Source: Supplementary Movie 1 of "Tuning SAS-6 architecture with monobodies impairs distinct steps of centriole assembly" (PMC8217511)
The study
The authors selected monobodies (small synthetic binding proteins, about 10 kDa) against SAS-6, a centriole protein from the green alga Chlamydomonas reinhardtii, and test how each affects SAS-6 assembly in cell-free assays and in human cells.

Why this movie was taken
To follow the kinetics of assembly, not only its end point. No cells are present: purified CrSAS-6_NL (globular N-terminal head domain plus the entire coiled-coil, forming homodimers; 44 nM final) is injected into a liquid cell, adsorbs on a mica surface, and is imaged by high-speed atomic force microscopy (PORT-HS-AFM). There is no fluorescent marker; colour reports height, brighter being higher. Left panel: CrSAS-6_NL alone (from an earlier study). Right panel: CrSAS-6_NL with monobody MBCRS6-15 from the onset of the reaction. The printed clock, on the left panel, runs from 0.0 to 381.4 s, about 2.56 s per frame; whether it applies equally to the right panel is not stated. A scale bar is on the right panel; its length is not given.

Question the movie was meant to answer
What do the proteins on the surface look like over time, and does this differ between the two panels?

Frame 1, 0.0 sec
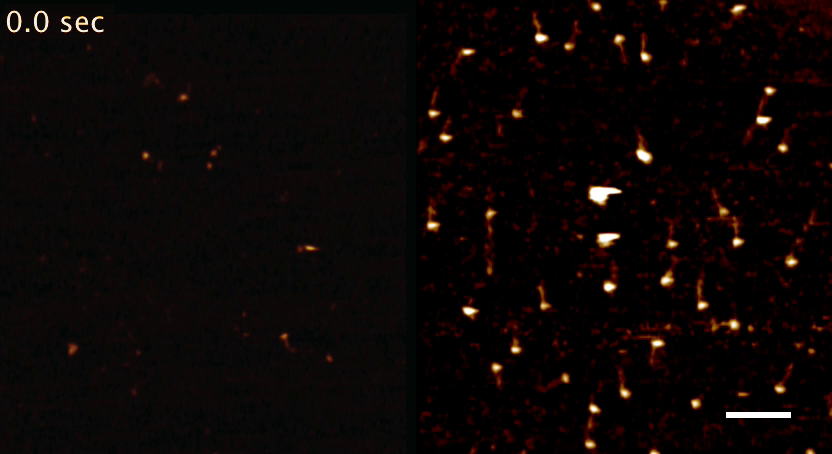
Each CrSAS-6_NL homodimer carries two globular head domains at one end of a long coiled-coil. In the cell, head domains of neighbouring dimers bind each other weakly, and nine dimers can close into a ring whose coiled-coils radiate as spokes. Stacked rings form the cartwheel, which helps set the centriole's ninefold symmetry. Because head-to-head binding is weak in solution, adsorption on mica probably promotes assembly by concentrating dimers in a plane where they can still diffuse and meet. The experiment asks whether MBCRS6-15 changes that assembly.

At time zero, the protein alone has barely begun to adsorb: only a handful of small, scattered particles stand above the mica, one or two with a hint of a tail. With the monobody, dozens of molecules already lie on the surface, most with a tall head and a thin tail, as expected for single dimers with the coiled-coil lying flat. Monobody bound to them cannot be distinguished here. Most stand apart, and I see no closed rings in either panel; two much larger, taller particles are probably aggregates. The starting densities differ, and the height scales may too, so this frame says nothing yet about relative assembly rates.

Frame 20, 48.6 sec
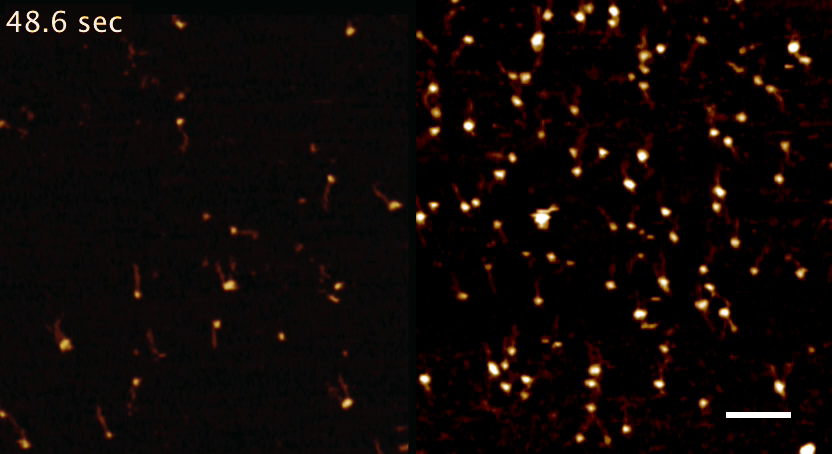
Dimers are now accumulating on the mica in both reactions, and the first small assemblies are probably forming. The protein alone has gone from a few specks to roughly twenty recognisable molecules, most with one head end and one coiled-coil tail. A few broader, taller head spots now carry two diverging tails, as expected if two dimers have joined through their head domains; two dimers landing side by side would look similar.

With the monobody, the surface has become about twice as crowded, and heads now sit in pairs and short clusters, some with more than one tail. Proximity alone does not prove binding, and at this density some contacts arise by chance. Some molecules hold their position for over 20 s while others shift, appear or vanish, so adsorption allows some mobility. The very large particles change place between scans and are probably loosely held aggregates. Neither panel shows a closed ring, and the unequal crowding still prevents a fair comparison of assembly.

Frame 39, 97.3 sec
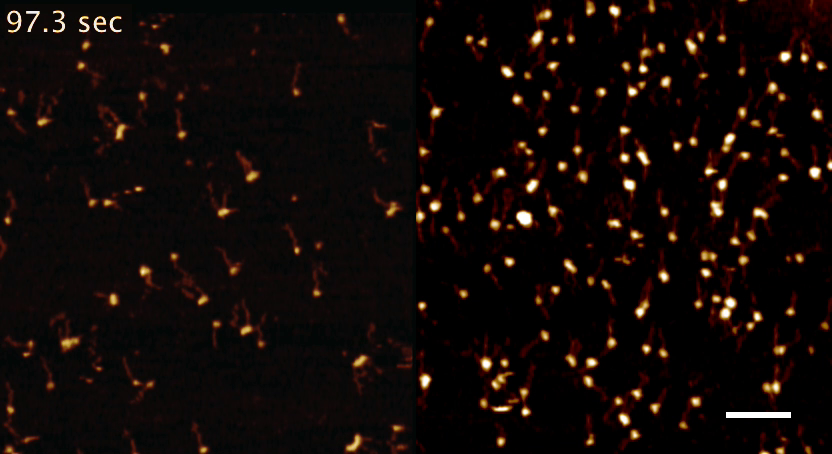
In the protein-alone reaction, dimers are probably now joining through their heads into small open oligomers. Recognisable molecules have roughly doubled, and several heads have broadened into short bars or arcs with two or more tails. One such complex stayed in place throughout and now has a wider head with more tails; another kept its broad, multi-tailed form for about 25 s, longer than a chance encounter would suggest. Another left its site within about 8 s, through dissociation, desorption or movement, so some complexes remain mobile or unstable.

With the monobody, adsorption has also continued, yet most molecules remain discrete heads with single tails. Some pairs and two-tailed particles are present, but clear multi-tailed arcs are not more common despite the crowding, so many of the clusters I noted earlier were probably chance neighbours. MBCRS6-15 may be altering head-to-head assembly, although brighter, blob-like heads could hide small oligomers. Neither panel shows a closed ring.

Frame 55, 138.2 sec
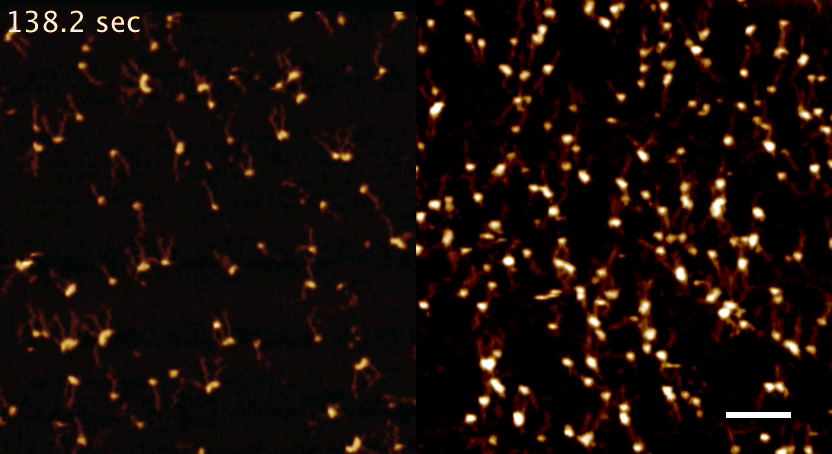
In the protein-alone reaction, dimers are joining head to head with a consistent curvature, as expected for pieces of a ring. The clearest complex is a C-shaped arc of heads with several coiled-coils splaying from its outer side; a shorter curved complex with fewer tails has held that site since about 107 s, so the arc probably lengthened in place. Its opening may still admit further dimers. Two multi-headed complexes lower in the field have held their sites throughout, so these oligomers outlast single molecules, many of which shift or vanish between scans. This suggests that several weak head contacts and several adsorbed tails anchor a complex together.

With the monobody, the surface has become much more crowded, and heads now form elongated clusters with bundled tails. At least two clusters persist over several scans, so MBCRS6-15 does not abolish association as far as this view can tell. Their heads look like short, compact blocks rather than smooth arcs, perhaps because the monobody changes the geometry of contact, though crowding and bright, saturated heads could conceal curvature. Neither reaction shows a closed ring.

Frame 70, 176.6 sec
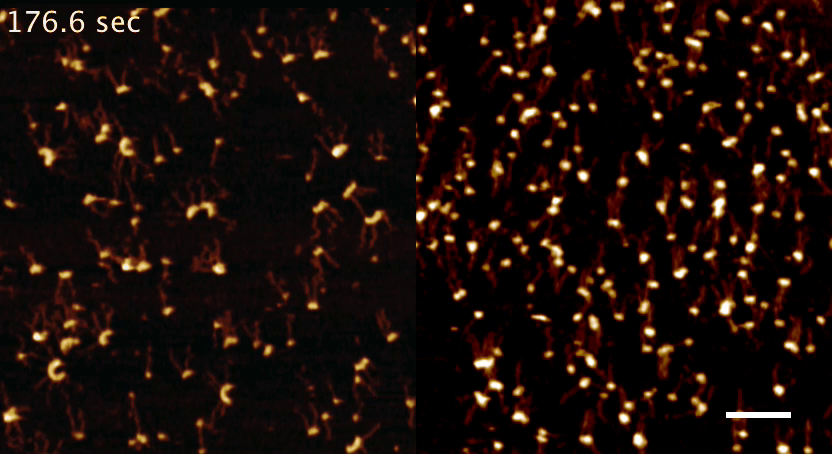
Protein-alone dimers are now reaching longer arcs, some spanning well over half a ring, so they keep joining with the same curvature. One C-shaped arc in the lower-left cluster became recognisable by about 164 s and has held its site since; it looks almost closed for a single scan at about 171 s and is an open C again by 174 s. A shorter arc nearby has held for the whole interval. The prominent arc I described last time shrinks to a small head group within about 5 s, and its site is nearly empty by 151 s, so a multi-dimer arc can still shed dimers or fragment; my inference that several contacts anchor a complex holds only for some. The arcs' open ends probably allow further dimers to join.

With the monobody, crowding has changed little, so adsorption may be approaching balance with loss. One stacked head cluster persists throughout, but a row of separate heads dispersed within about 20 s. One short curved row and one loose group around a gap appear, but smooth arcs remain uncommon despite the greater density. This strengthens the case that MBCRS6-15 disfavours normal ring-like assembly. I see no lasting closed ring in the protein alone and none with the monobody.

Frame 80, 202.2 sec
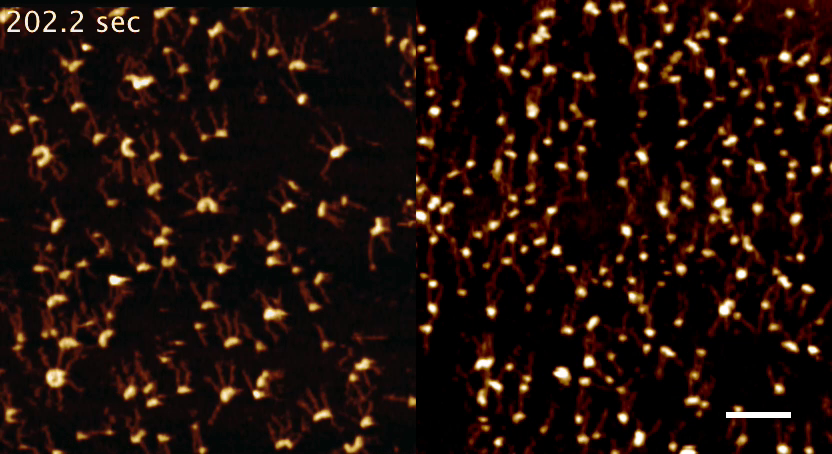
Protein-alone dimers now close rings, apparently by two routes. In the lower-left cluster a long arc is still open at about 184 s, but by 187–189 s its heads surround a central hole, and it keeps its site and form to 202 s with coiled-coils radiating outward. The arc and the ring cover much the same area, so bending of the arc to join its own ends, with little or no gain of dimers, fits best; in other HS-AFM work, open SAS-6 polymers also close and reopen without losing dimers (PMC8548535). The subunits cannot be counted here, so ninefold symmetry is not shown.

At the centre, two separate short oligomers at 179–182 s become a single closed outline around a hole at 184 s, probably by joining. This ring is open again by 187 s and stays a horseshoe to 202 s, so closure alone does not secure it. The lower C-shaped arc ends as a shorter one, while an upper-left complex broadens into a new C.

With the monobody, one stacked cluster with bundled tails persists, but last interval's loose group around a gap loses its outline. No arc closes despite the denser surface, consistent with MBCRS6-15 impeding ring formation.

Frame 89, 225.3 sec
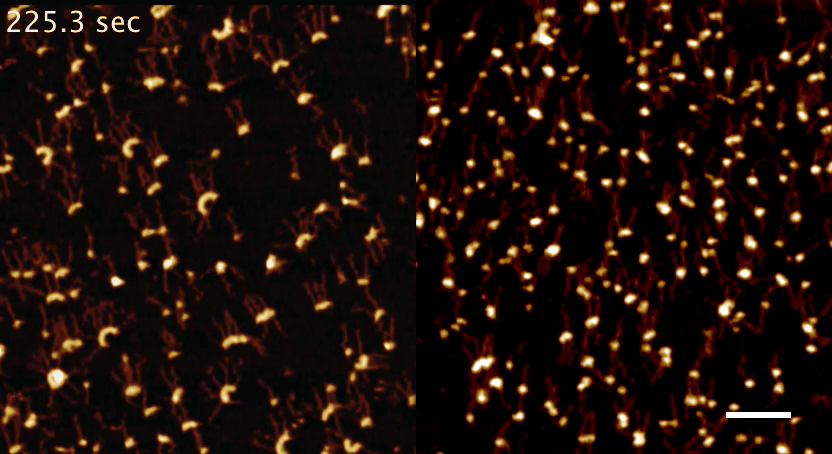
Protein-alone dimers are still lengthening arcs, and the central complex shows it best. It begins as a short, cap-like arc, extends between about 210 and 215 s, and by 225 s forms a smooth C with coiled-coils radiating from its outer side. Its opening also turns sideways, so uneven gain and loss at its ends or rotation on the mica probably contributed. A smaller C to its upper left holds its site throughout and lengthens slightly, whereas the left-hand C opens into a hook, so growth and loss continue side by side.

The closed ring keeps its central hole through 220 s, which supports its stability. At 225 s the hole is masked by a taller signal, perhaps protein landing on top; one scan cannot establish stacking.

With the monobody, heads remain mostly discrete or in compact clusters. One stacked cluster persists while a large aggregate leaves; no clear arc or closed ring appears, again consistent with impaired ring assembly.

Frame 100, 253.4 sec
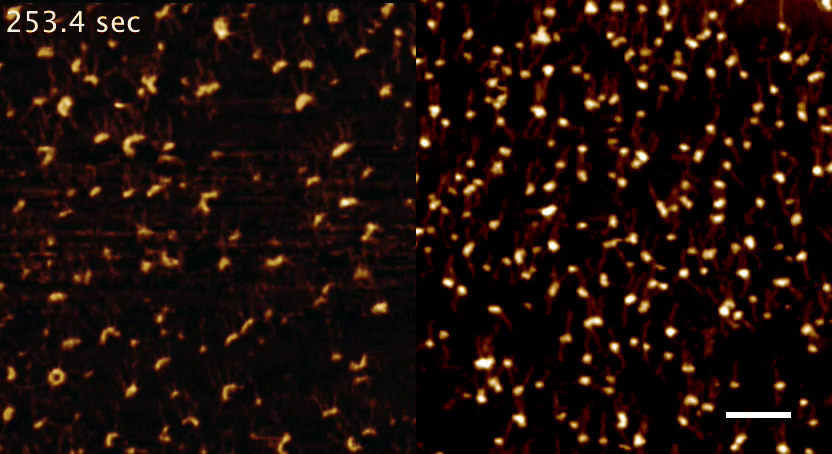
Protein-alone SAS-6 is keeping its closed ring while open arcs continue to be remodelled around it. The ring's central hole is visible again by 230 s and remains through 253 s, so the tall material I noted at 225 s was transient and gives no evidence of stacking. The ring has now lasted about a minute, so some closed contacts are durable.

Near the top edge, a V-shaped complex curls round until its heads surround a hole at about 246 s, then stays compact with coiled-coils spreading on all sides. It may be a second lasting closure, though its hole fills in within a scan. A new C appears among the upper-left dimers by 235 s and keeps its site, while the neighbouring C kinks and thickens, probably as dimers bind and leave or its flexible heads shift. The central C, with its coiled-coils splayed, holds its form through 248 s. Its angular shape at 253 s may mean partial breakage, but poor tip tracking in that scan also blurs the tails, so loss is uncertain.

With the monobody, the stacked cluster persists and short head groups come and go, but no stable smooth arc or ring forms, consistent with the earlier notes.

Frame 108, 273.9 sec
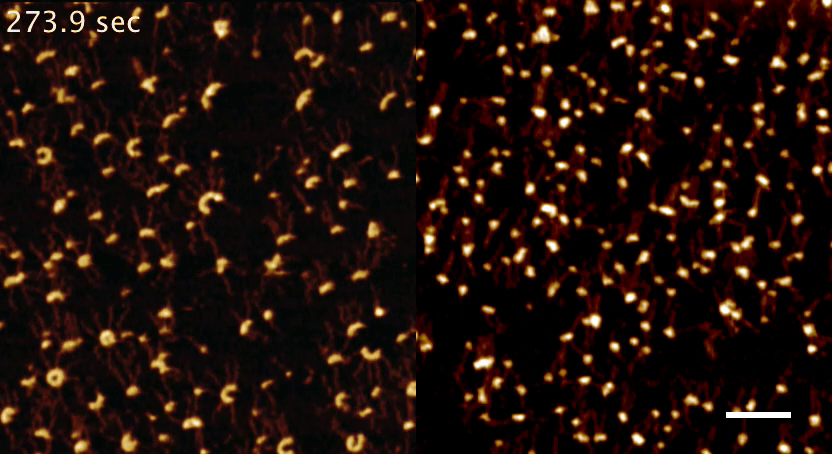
Protein-alone dimers are closing more rings, but closure can be short-lived. The left-hand complex, an open hook or C at 253–258 s, surrounds a small central hole from about 261 to 266 s; by 269–271 s it has reopened as a C at the same site. Poor tracking thins its outline before closure, and its area changes little between the well-tracked C, ring and reopened C, so its ends probably met and parted without much gain or loss of dimers. This weakens my idea that closure alone secures a ring. The original lower-left ring keeps its hole throughout, so some rings are much more durable.

Near it, the long arch present since the 225 s scan looks thin during the poorly tracked scans, is a clear C at 261–266 s and closes around a small hole by 269–271 s, again with little change in area; the hole is obscured at 273.9 s. The central C regains its smooth curve and radiating coiled-coils by 256–261 s, so its angular shape at 253 s was probably mostly poor tracking.

With the monobody, the stacked cluster persists among discrete heads, and still no ring forms, widening the contrast despite the denser surface.

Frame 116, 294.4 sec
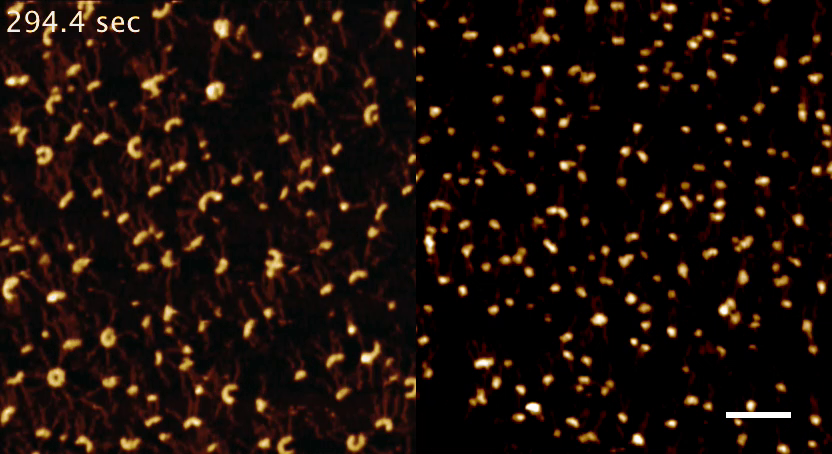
Protein-alone SAS-6 oligomers have now joined to make a ring. Near the top right, two adjacent arcs approach and touch between about 266 and 279 s and are still separate pieces at 281.6 s; at 284.2 s both are gone and one compact ring with a small hole and radiating coiled-coils takes their place, holding its site to 294 s. The ring covers about the same area as the two arcs together, so they most likely fused within one scan, although a dimer may also have been gained. At the left edge, a short, nearly straight oligomer lengthens into a C.

The complex that closed near the original lower-left ring stays closed throughout, so two rings now persist there side by side. Open assemblies still lose material: the central C ends shorter and wider open. The left-hand complex that briefly closed earlier remains a C with a narrow gap. An upper arc becomes tall and compact only in the last scan, too recently to call it closure or stacking.

With the monobody, the heads remain discrete or in short clusters, and no ring appears. Their coiled-coils fade abruptly at 294 s while many heads hold position, so this is probably a contrast or tracking change, not tail loss.

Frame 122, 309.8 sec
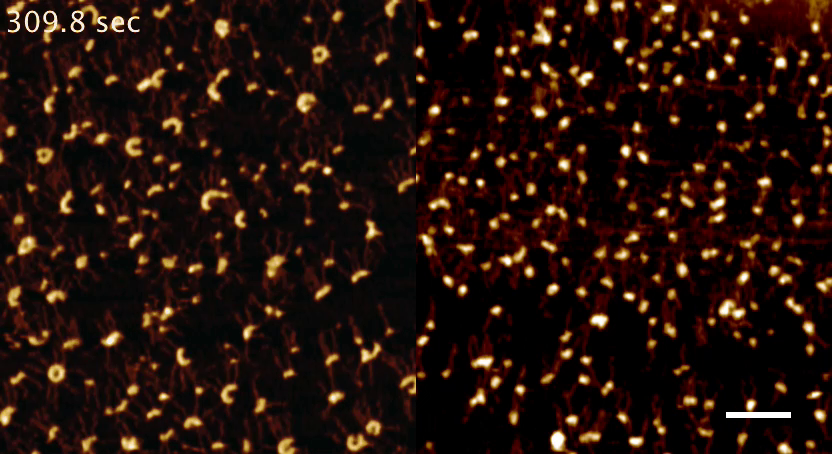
Protein-alone dimers now go from a short oligomer to a ring-like complex within about 10–12 s. At the left edge, a short bar at 297 s lengthens into an arch by 305 s and surrounds a narrow hole at 307 s; it then turns compact with a tall spot, so its closure needs confirming. Such speed fits the joining of pre-formed oligomers as well as dimer-by-dimer addition.

Closure remains reversible. The ring beside the original lower-left one, closed since about 269 s, loses its hole at 297 s and collapses into a bar covering about a quarter less area by 302 s, so a ring that lasted nearly half a minute can still break and probably lose dimers. The left-hand complex alternates between an open C and a closed outline, ending ring-like, so its last head contact is probably weak or strained. The upper complex that became compact at 294 s reopens as a C, so it had not stably closed. The original lower-left and top-right rings persist.

With the monobody, coiled-coils reappear by 297 s, confirming that their fading was a contrast effect. Heads remain discrete or in compact clusters, with no ring.

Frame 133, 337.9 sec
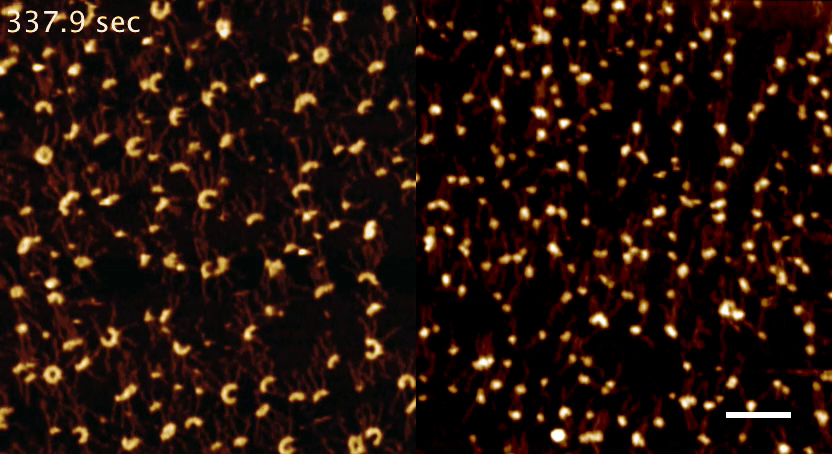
Protein-alone dimers are still exchanging between short oligomers and longer arcs, and some gain looks like the meeting of oligomers. Near the centre, two short multi-tailed oligomers repeatedly approach each other, face one another as curved pieces by 328–333 s, and end nearly enclosing a gap; true contact is unproven. Below and to the left, a compact block opens into a C by 320 s, looks tall and compact at 328 s, then is a C again, so compact forms can hide arcs. The central C still carries a long extension at 323 s, loses it by about 325 s and then curls into a tighter C, while its neighbour moves off or is replaced by a shorter arc.

The lower-left and top-right rings persist, and the left-hand complex, open at 320 s, is ring-like from about 323 s. The left-edge complex I described as nearly closing shows no clear hole now, so stable closure is not supported.

With the monobody, heads remain discrete or in compact clusters despite their density, with no ring.

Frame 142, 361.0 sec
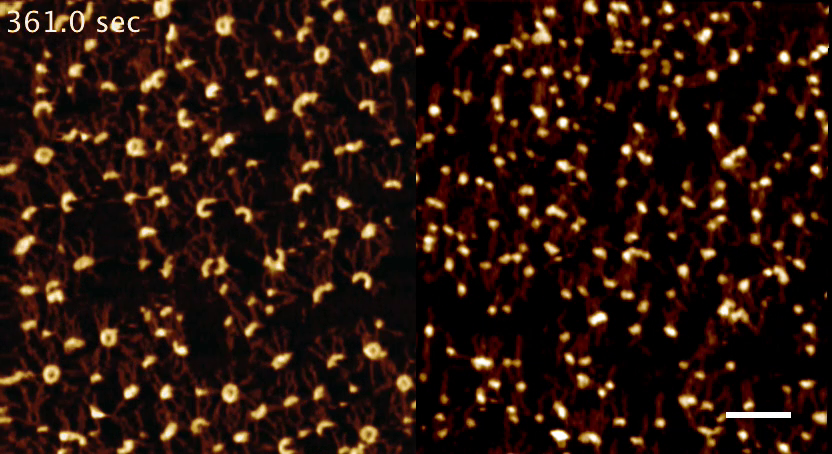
Protein-alone dimers are now closing several arcs at once, the clearest shift so far from open oligomers to rings. The C just right of the persistent left-hand ring is closed around a hole by 345.6 s and still ring-like at 361 s. Lower down, at least two more C-shaped arcs, including one near the bottom centre, have become rings by 353 s, and another at lower right looks ring-like by the end. The compact complex near the top edge also shows a clear central hole by about 348 s. Coiled-coils still radiate outward. Since the others began as long arcs, filling or sealing one last gap probably sufficed.

Closure is still not always secure: the central C is a ring from about 345 to 351 s, reopens as a hook by 353 s and is a C again by 358 s. The two facing oligomers stay side by side with gaps between them, so proximity alone does not seal a ring. The older rings persist.

With the monobody, heads come and go in compact clusters on an equally crowded surface, but no ring forms, so the contrast in closure has widened.

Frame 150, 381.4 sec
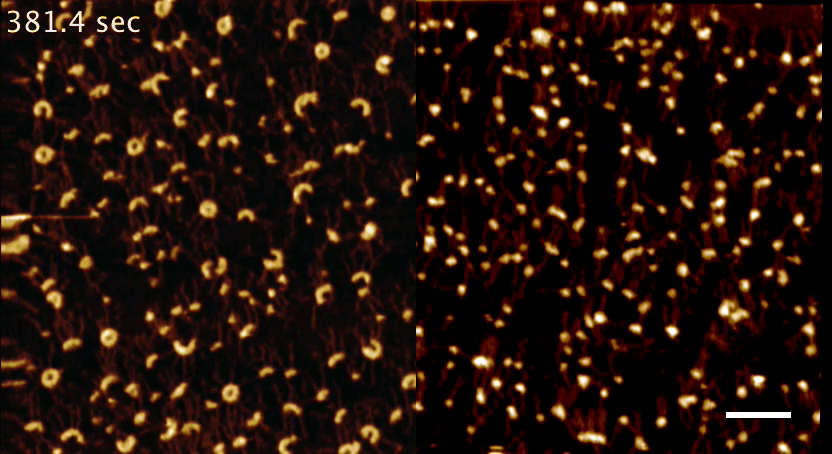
Protein-alone dimers seal the central complex into a ring that now lasts. A C at 361 s, it surrounds a hole by 363.5 s and keeps its site and closed form to 381 s, about 18 s against roughly 5 s for its earlier closure. A single scan interval fits one last dimer docking or the arc's two ends snapping together. Nearby, a short oligomer lengthens into a U by about 369 s, while the two facing oligomers keep opening at one side or the other and do not seal lastingly.

Several older rings persist, including the lower-left and left-hand ones, but two ring-like complexes at lower right end as open Cs, so rings, arcs and short oligomers still coexist and exchange.

With the monobody, most heads remain discrete or in compact clusters. The longest-lived cluster gains further heads after about 360 s, and they curl around a small gap at about 371–376 s, but its heads are lumpy and uneven, without the smooth outline and evenly radiating coiled-coils of a ring. MBCRS6-15 therefore appears to block ring assembly rather than adsorption or all association, probably by obstructing or redirecting head contacts, though this view cannot show where it binds.

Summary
CrSAS-6_NL homodimers adsorb on mica, where weak head-to-head contacts join them into curved oligomers with coiled-coils radiating outward; arcs that lengthen enough can close into rings. With the protein alone, only a few particles were present at 0 s. Small multi-tailed oligomers followed by about 97 s and a clear C-shaped arc by 138 s. A ring closed for one scan at 184 s, and the first lasting ring closed by about 187–189 s. That ring persisted, while arcs kept gaining and losing material; one complex closed at about 261–266 s and reopened by 271 s. Closure became commoner at 345–361 s, and by 381 s about eight or nine rings coexisted with many arcs and short oligomers.

With MBCRS6-15, dimers were denser at the start, crowded the surface by 138 s and then increased only slowly. They stayed as discrete heads or compact clusters, with no recognisable ring. The monobody thus probably obstructs or redirects head contacts, although its binding site is not visible here.

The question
Yes, the panels differ, and the movie shows this clearly. The protein alone progresses from scattered dimers (0 s) through short oligomers and arcs (138.2 s) to a closed ring among arcs (253.4 s), then several rings (309.8 and 381.4 s). Elongated or ring-sized objects make up nearly half of its particles at the end, against about a tenth with MBCRS6-15, where heads with tails and compact clusters predominate and no ring appears despite greater early crowding.

The movie only partly answers the kinetic question. Starting densities differ, the clock may not apply to the monobody panel, and very bright heads could hide small arcs. Each condition is one field, so rates and reproducibility cannot be judged.

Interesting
1. Rings differ in durability. The first lasting one persisted for over three minutes, another for about 26 s before collapsing, and others reopened within seconds, some with little change in area. I am confident of reopening, less of its cause. In other HS-AFM work, SAS-6 polymers of 7–10 dimers close and reopen without losing dimers, with lifetimes that depend on dimer number (PMC8548535). Higher-resolution imaging could count spokes here and relate number to lifetime.

2. Pre-formed oligomers join. Two arcs present at 281.6 s were replaced by one ring of about their combined area at 284.2 s, and two pieces at the centre became a short-lived ring at 184 s. Two facing oligomers nearby stayed unsealed through most of 323–381 s, so joining may need correct alignment. Confidence is fairly high for joining, low for alignment; association of oligomers is also reported in PMC8548535. Faster imaging, or mixing arcs carrying distinguishable tags, could test alignment.

3. Monobody-treated heads form persistent compact assemblies. One cluster at nearly the same site from about 100 to 381 s grows from two heads to several, and three heads in a column keep similar spacing from about 240 s. Heads also hold their sites more often than without monobody (about 60% against 36% over 26 s), though arcs changing shape lower the second figure. MBCRS6-15 might redirect association rather than abolish it: a structural model in another movie of this study shows bound dimers still joined through their heads but twisted out of the ring plane into a helix. Whether these clusters are pieces of such a helix is a guess; sticking or crowding could explain them. Density-matched controls, a non-binding monobody and cryo-EM would help.

